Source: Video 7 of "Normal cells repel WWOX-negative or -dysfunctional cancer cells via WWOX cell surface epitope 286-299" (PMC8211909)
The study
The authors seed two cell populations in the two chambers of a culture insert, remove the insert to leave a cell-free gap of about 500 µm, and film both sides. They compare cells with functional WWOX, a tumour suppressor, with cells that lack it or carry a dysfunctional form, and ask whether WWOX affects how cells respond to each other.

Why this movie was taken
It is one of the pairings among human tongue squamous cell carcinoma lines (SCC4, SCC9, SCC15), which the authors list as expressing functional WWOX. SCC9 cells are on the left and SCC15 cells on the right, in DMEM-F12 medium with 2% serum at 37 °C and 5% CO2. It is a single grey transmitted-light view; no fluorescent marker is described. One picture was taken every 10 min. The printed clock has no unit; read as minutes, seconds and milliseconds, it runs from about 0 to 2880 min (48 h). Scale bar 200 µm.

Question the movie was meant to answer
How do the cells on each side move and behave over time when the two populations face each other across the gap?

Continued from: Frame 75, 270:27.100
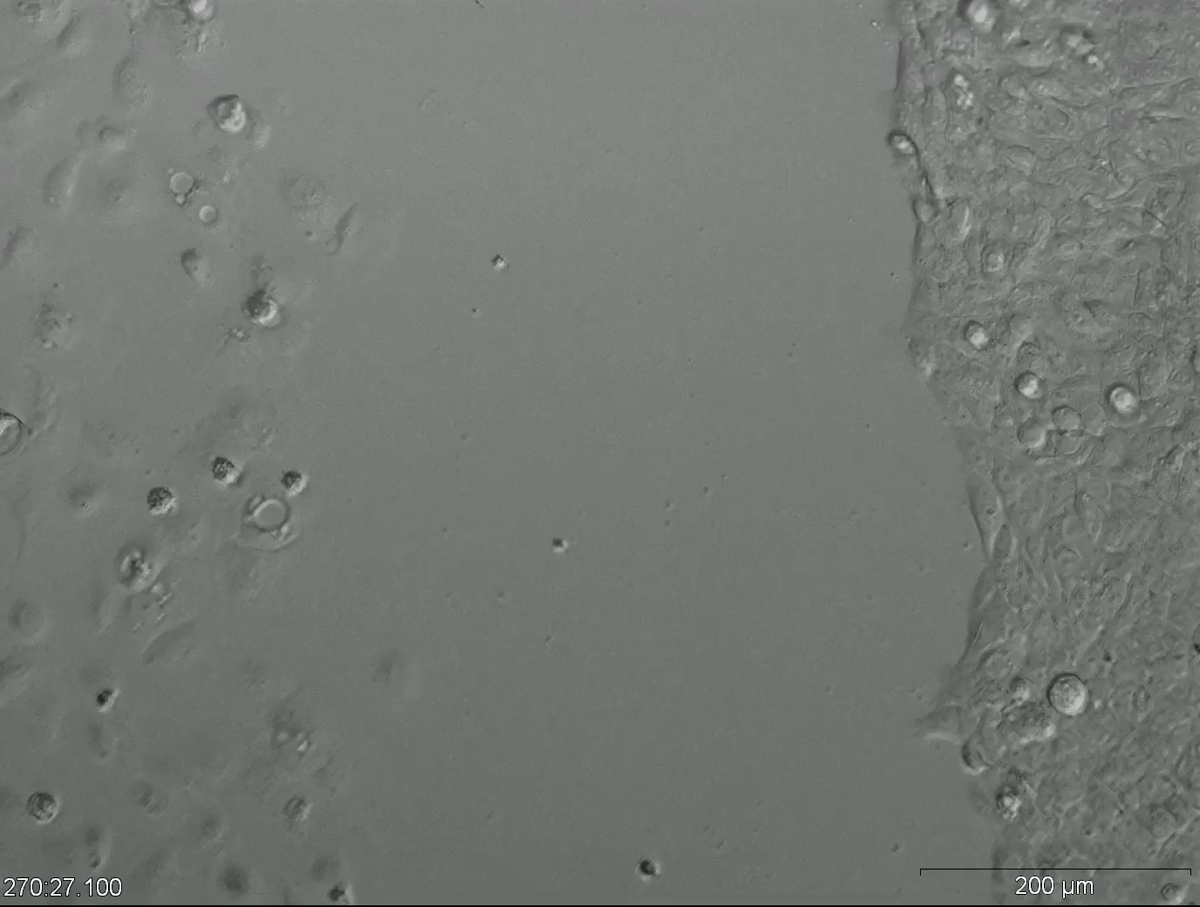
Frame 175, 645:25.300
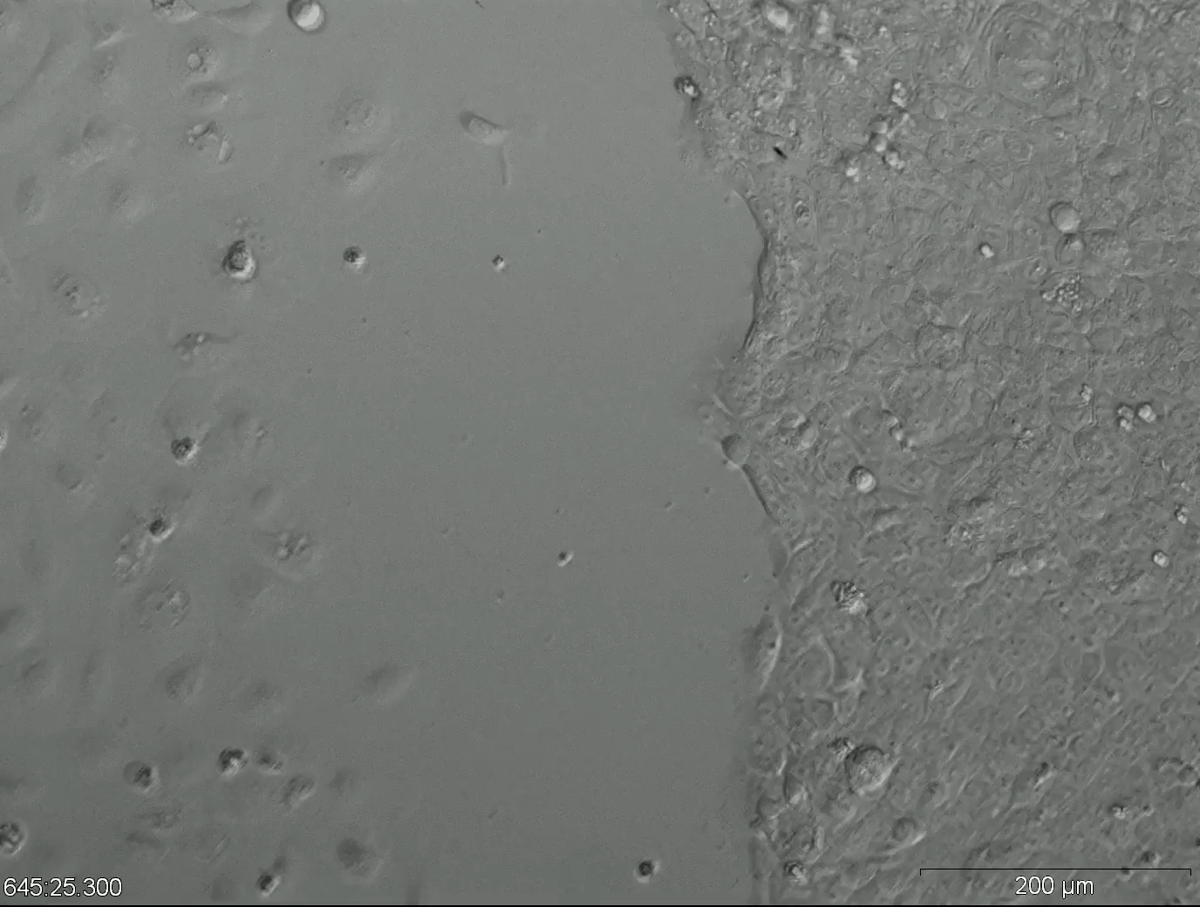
The SCC15 epithelium has shifted from halting local advance to sustained collective migration. Its whole front moves about 115–180 µm toward SCC9. The upper stretch keeps a fairly steady pace, mostly 20–30 µm/h, while the concave middle speeds up from below 10 to roughly 35–40 µm/h and catches up. Taut edges then form in new places, so bays seem to be temporary balances between tension and protrusion.

Followers are now fully recruited: the largest round cell first slides along the sheet, then after about 390 min travels gapward near 30 µm/h, matching the front. Interior cells look broader and flatter, so spreading probably helps supply the area, although division could contribute.

SCC9 still sends out individuals. An elongated cell trailing a thin tail crawls into the gap at roughly 35–45 µm/h. A small, dark, rounded cell moves about 170 µm, mainly along the margin, then halts after about 450 min, perhaps by drifting and reattaching. Most flat cells advance little, and the populations have not touched.

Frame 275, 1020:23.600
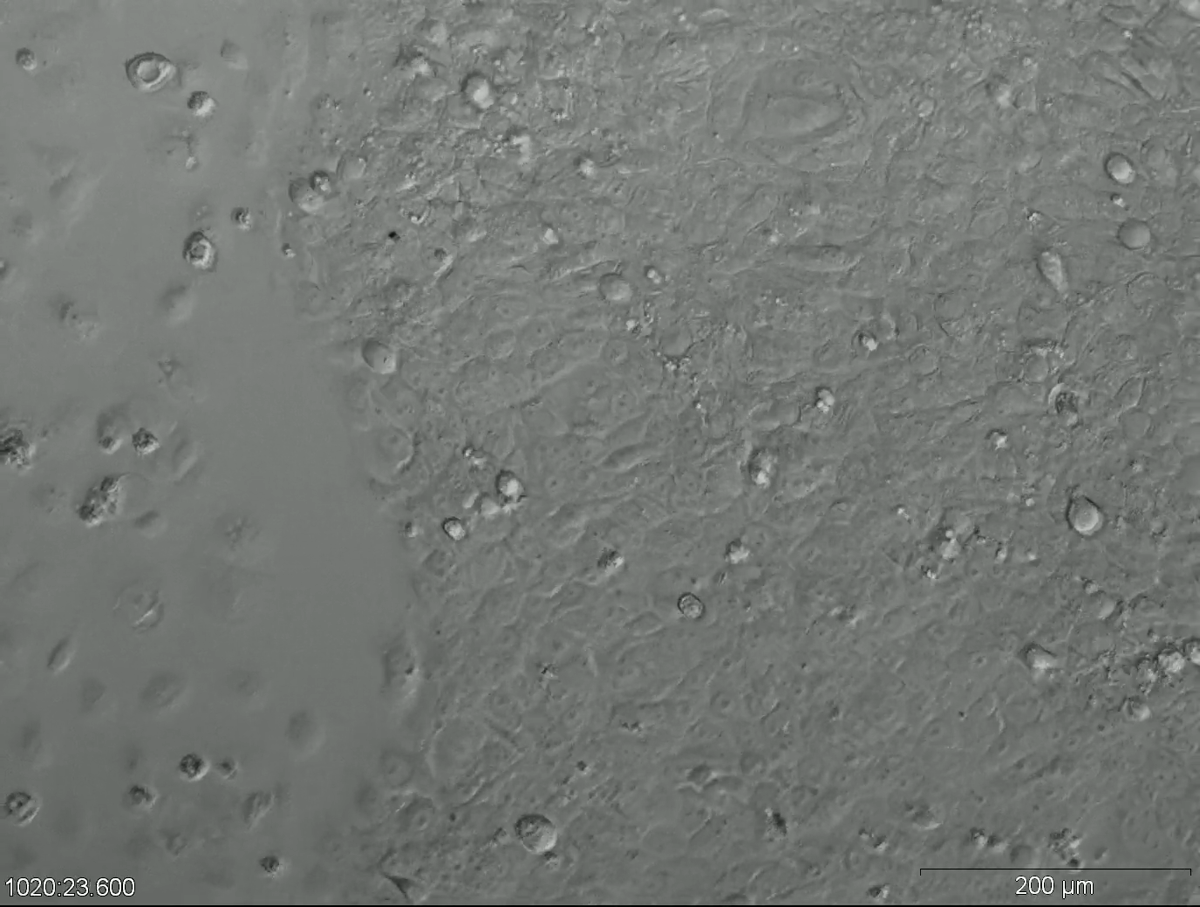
The SCC15 epithelium has accelerated and now crosses most of the gap as one sheet. Its front travels about 250–350 µm, peaking near 50–70 µm/h between about 705 and 885 min, then easing to roughly 30–50 µm/h as it nears SCC9. Taut edges give way to a low, spread margin, so protrusion and traction probably now dominate edge tension. The largest round cell keeps pace, but tissue much further back moves only about 170 µm. The sheet therefore stretches, perhaps by spreading plus division. Once-still gap debris is swept along, some slightly ahead of the thick margin, suggesting thin lamellae there.

SCC9 begins to give ground. The elongated crawler stops advancing by about 765 min and cannot be followed once SCC15 arrives. In the upper part of the gap, the nearest flat SCC9 cells narrow into strips lying along the SCC15 front and move ahead of it by up to about 80 µm, which favours displacement over overrunning. Low in the gap, the flat cell that has stood alone since about 90 min holds until about 945 min, then moves back some 45 µm while the thick SCC15 edge is still roughly 50 µm away. SCC9 cells furthest back shift only about 10 µm, so stage drift is not the cause. Thin lamellae I cannot see, pushing through neighbours, or active retreat could each explain it.

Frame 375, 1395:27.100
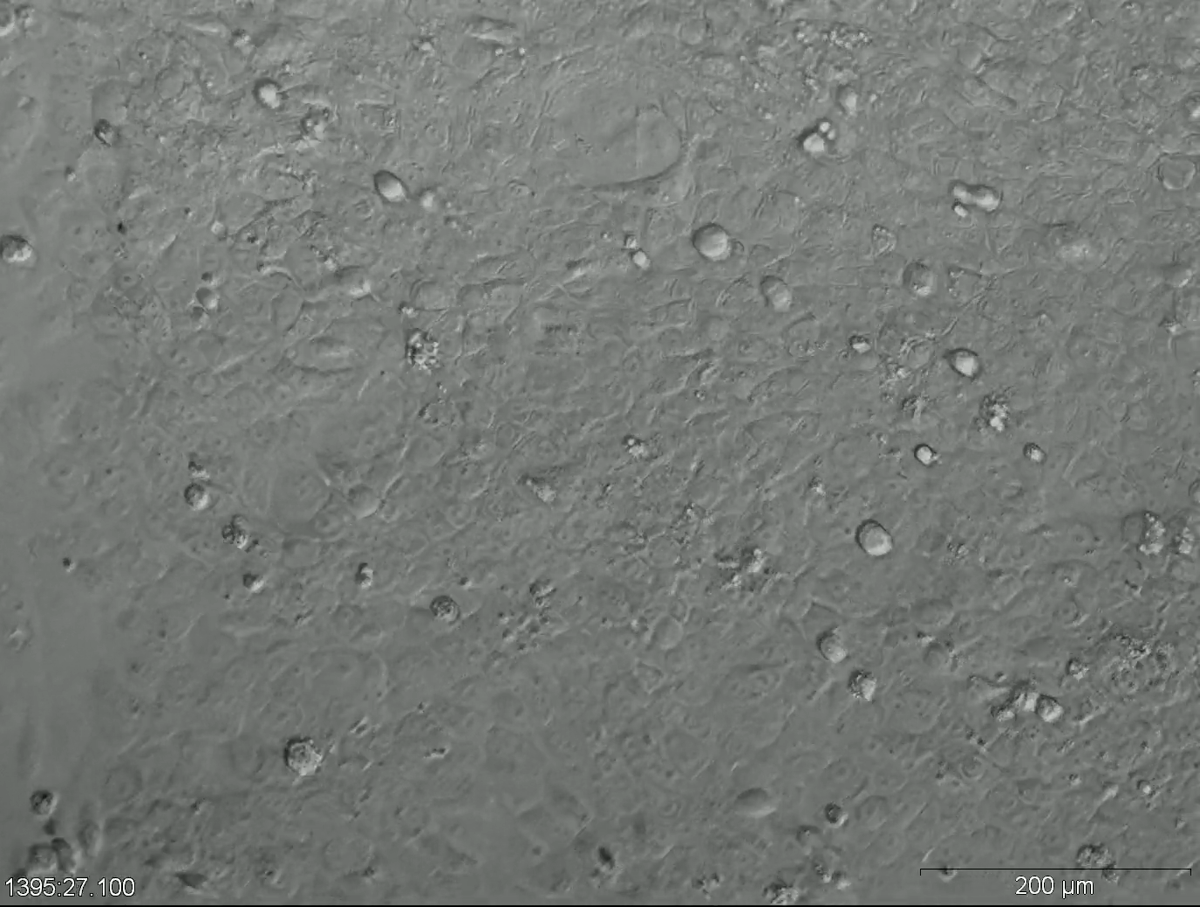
The SCC15 epithelium keeps migrating as one sheet and SCC9 is displaced ahead of it, so the fronts do not settle into a stable boundary. The cobbled SCC15 layer remains distinct from the smooth, flat SCC9 layer, and SCC9 is left with only a narrow strip at the far edge of the view. Material just behind the SCC15 margin travels about 200 µm at a steady 28–35 µm/h, so meeting SCC9 does not halt it. The largest round cell follows by about 155 µm and tissue further back by about 110 µm, so the sheet is still stretching.

Rounded and flat SCC9 cells move the same way, but in a graded manner: by about 1215 min those nearest SCC15 have shifted roughly 50–75 µm, while those some 150 µm further back have mostly moved less than 10 µm. The near-stillness of the far cells rules out stage drift, and the gradient means that the SCC9 population is being compressed. Nearest cells stay just ahead of the front, and none that I can follow passes beneath it. Pushing therefore fits well: in other colliding epithelia, denser tissue displaces sparser tissue, largely through myosin-generated force (PMC9276766). Active retreat could still contribute.

A few SCC15 cells behind the front end as clustered blebs, probably dying, without disrupting the sheet.

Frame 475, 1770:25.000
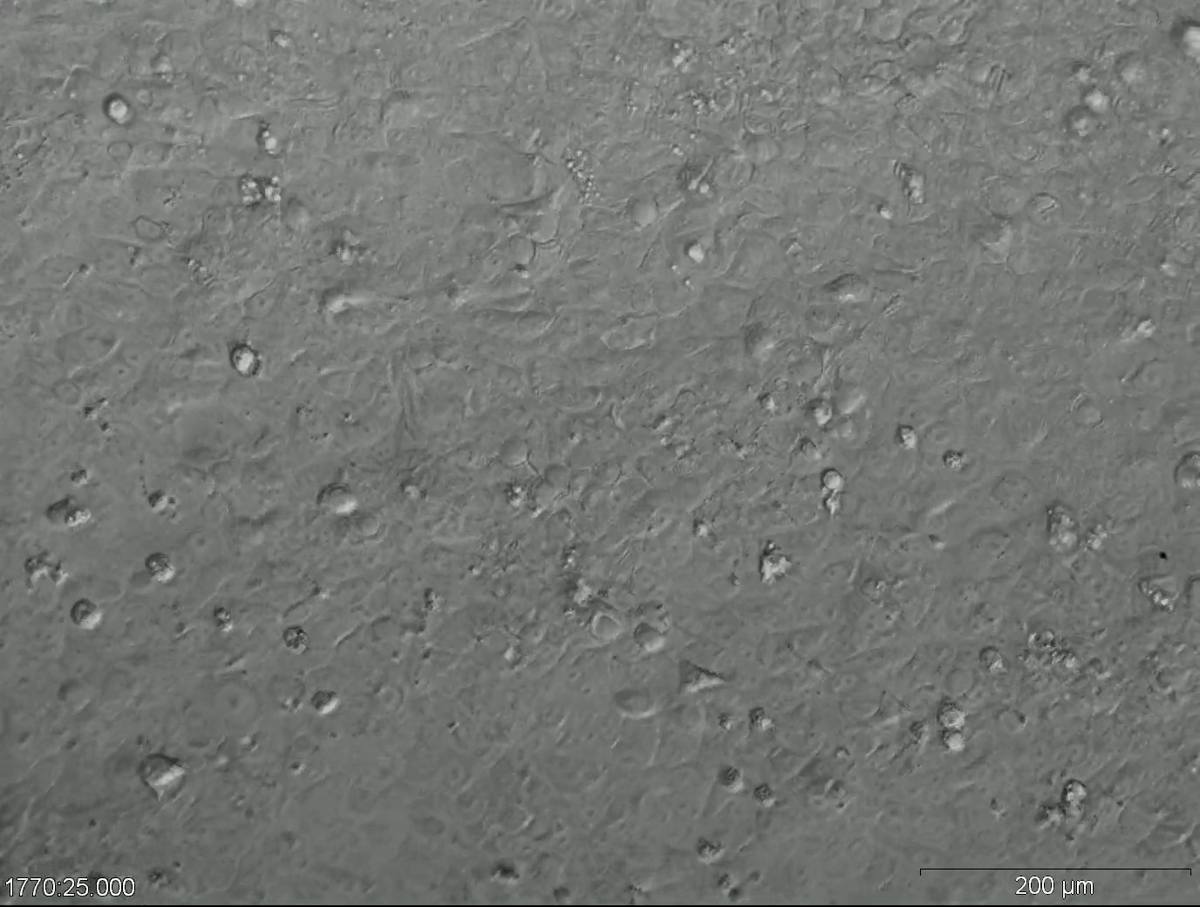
SCC15 completes its takeover of the visible ground. The smooth SCC9 strip narrows and moves out of view between about 1455 and 1605 min, and the last dark, rounded SCC9 cells, low at the far edge, are gone by about 1665 min. The continuous layer that remains traces back to the SCC15 sheet, although a few flat SCC9 cells hidden beneath it cannot be excluded. What happens at the boundary can no longer be seen.

The SCC15 layer keeps flowing in the same direction, but more slowly. Rounded cells in its leading part move about 100-130 µm, averaging 16-21 µm/h, down from roughly 28-35 µm/h. Cells far behind move about 70 µm, so the sheet still stretches. Slowing could reflect resistance from compressed SCC9 beyond the view, or crowding and restraint within SCC15 itself.

Turnover continues: one oval cell breaks into clustered blebs, probably dying, and a large round cell further back becomes lobed. A flat cell rounds up, then is no longer round within about two hours, consistent with division, though no daughters are resolved. The layer stays continuous throughout.

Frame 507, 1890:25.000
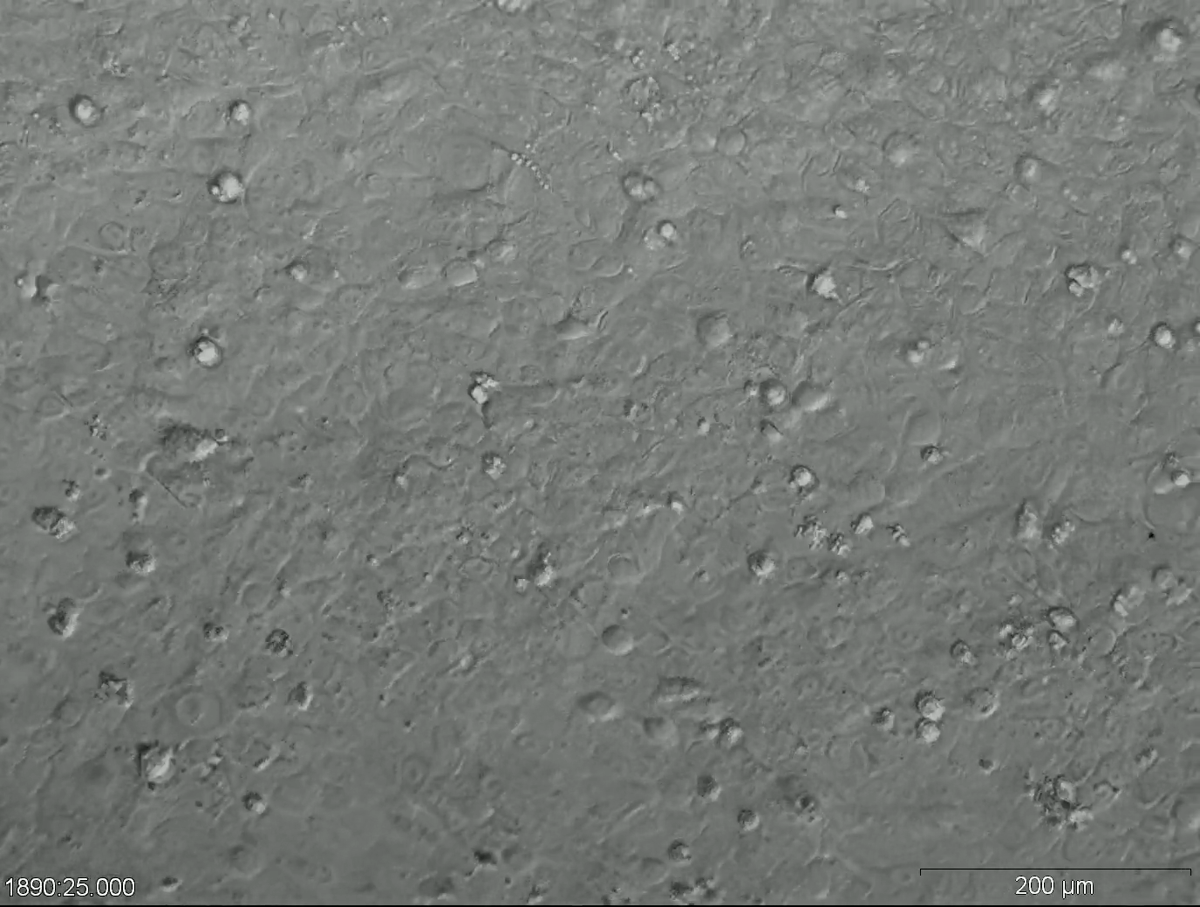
The SCC15 layer still creeps in its original direction of advance, but the stream is losing speed and becoming less even. Rounded cells in its upper and central parts move about 22–35 µm (roughly 11–17 µm/h), while many in the lower leading part move only about 13–16 µm, below the earlier 16–21 µm/h. Local crowding or resistance from SCC9 beyond the view could explain this, as could stronger cell-cell restraint.

Raised, rounded and blebbed material, fairly constant while the sheet was crossing, now starts to increase. One central cell contracts and blebs within 15 min and remains irregular for nearly two hours without resolved daughters, favouring death. An oval cell behind it follows a similar course, and a granular dark patch appears late in the leading part of the layer, perhaps another failing cell; because that ground was taken by the SCC15 sheet, it is probably SCC15 tissue. A triangular cell low in the layer becomes broader and oval, probably by respreading. No hole opens, so neighbours probably keep the layer sealed.

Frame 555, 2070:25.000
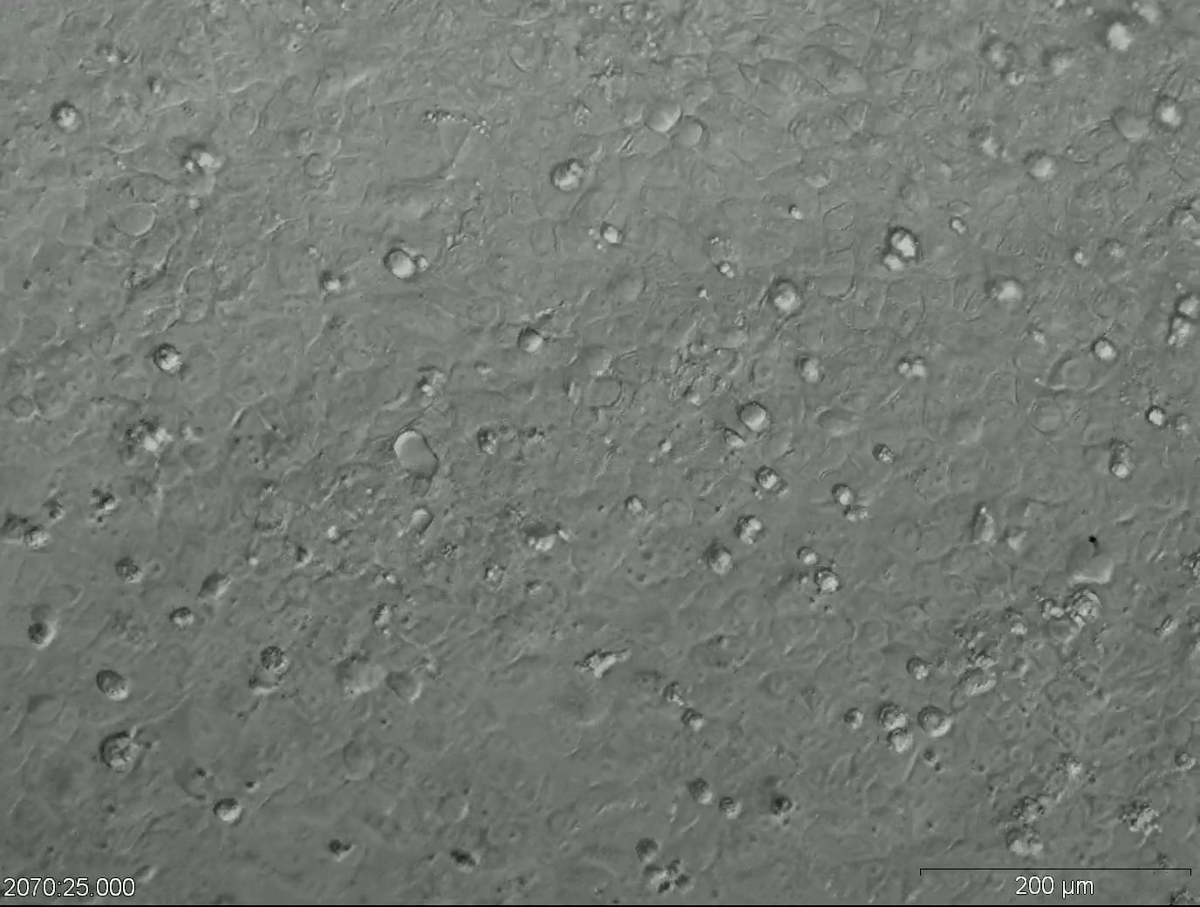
The SCC15 layer still drifts in its original direction, with its shear continuing: rounded cells in the upper and central layer move about 25–50 µm (roughly 9–17 µm/h), while several in the lower leading part move only 13–20 µm. Such unequal motion strains the junctions between neighbours.

A local disruption now appears mid-height in the leading half of the layer. Within 30 min a raised, folded ridge about 75 µm long forms where cells were flat, with a roughened strip running diagonally away from it. The ridge soon breaks into blebbed pieces, and by about 2010 min a smooth, swollen body some 30 µm across stands there and persists. Probably one or more SCC15 cells lost adhesion, contracted and began to die or be extruded; buckling under uneven stress could also start this. No lasting bare hole is clear, so neighbours probably cover the site.

Two other flat cells round up and stay round for at least an hour. One carries a small bead and the other ends lobed, so both division and death remain possible.

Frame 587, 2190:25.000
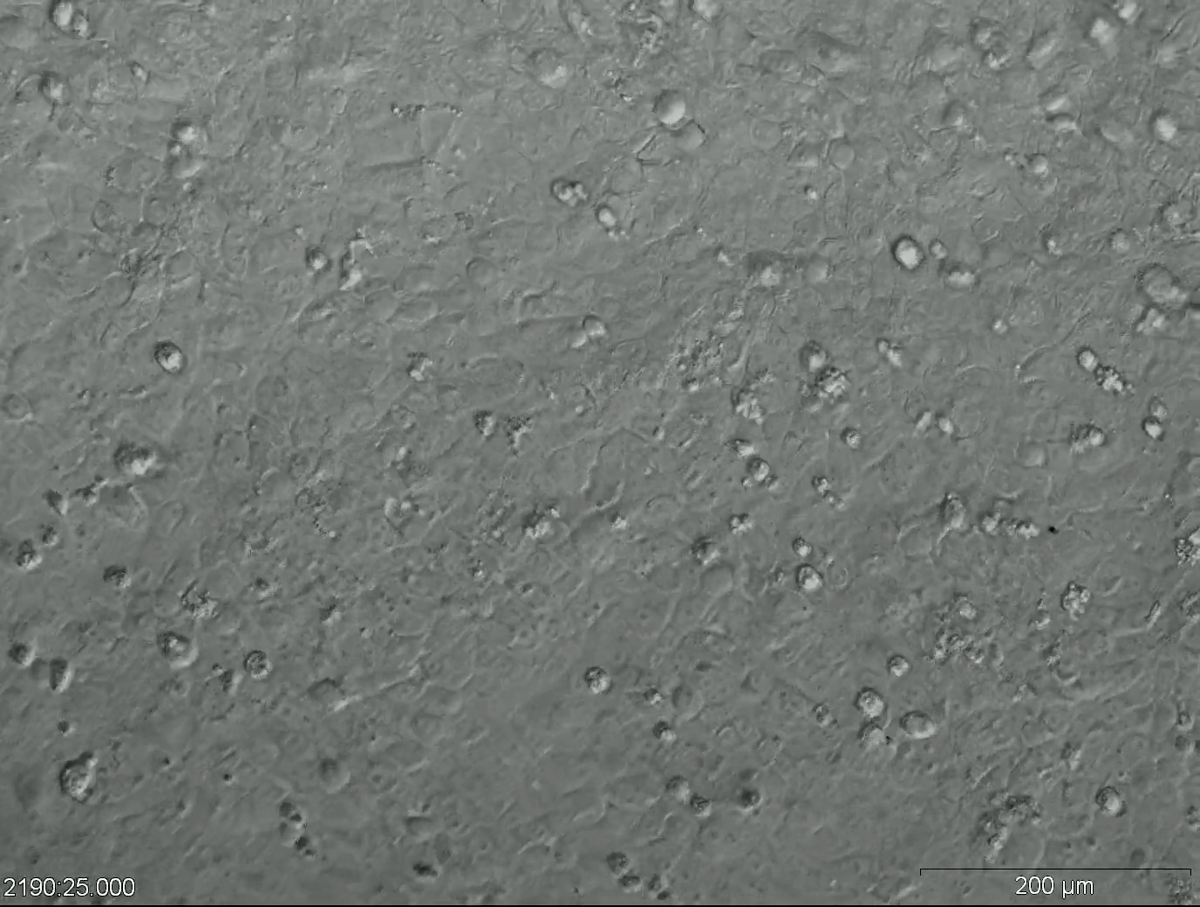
Cell loss is still under way in the SCC15 layer, but the remaining cells keep it continuous while they creep unevenly onward. The smooth, swollen body stays in place for over an hour, then vanishes between about 2145 and 2160 min, leaving small, crumpled remnants. Rupture of a dying, fluid-swollen cell is most likely, though detachment is possible. In other work, UV and cold shock make a single gas bubble swell from the nucleus of cells with functional WWOX, but that process is retarded at 37 °C (PMC4480731), so it is a less likely explanation here. A smaller round body beside it also turns irregular. No bare hole opens, so neighbours probably cover the site.

Nearby, a tapered cell contracts within 30 min and becomes a blebbed cluster, favouring death. The bead-bearing round cell also ends in irregular pieces, whereas its lobed counterpart is now a smooth oval, so its fate remains open.

Several rounded cells travel 25–38 µm in the original direction of advance, while others move under 15 µm and one barely shifts. One lower cell makes most of its move between 2100 and 2145 min. This patchwork suggests local pulling, or loosely held cells shifting, more than one uniform stream.

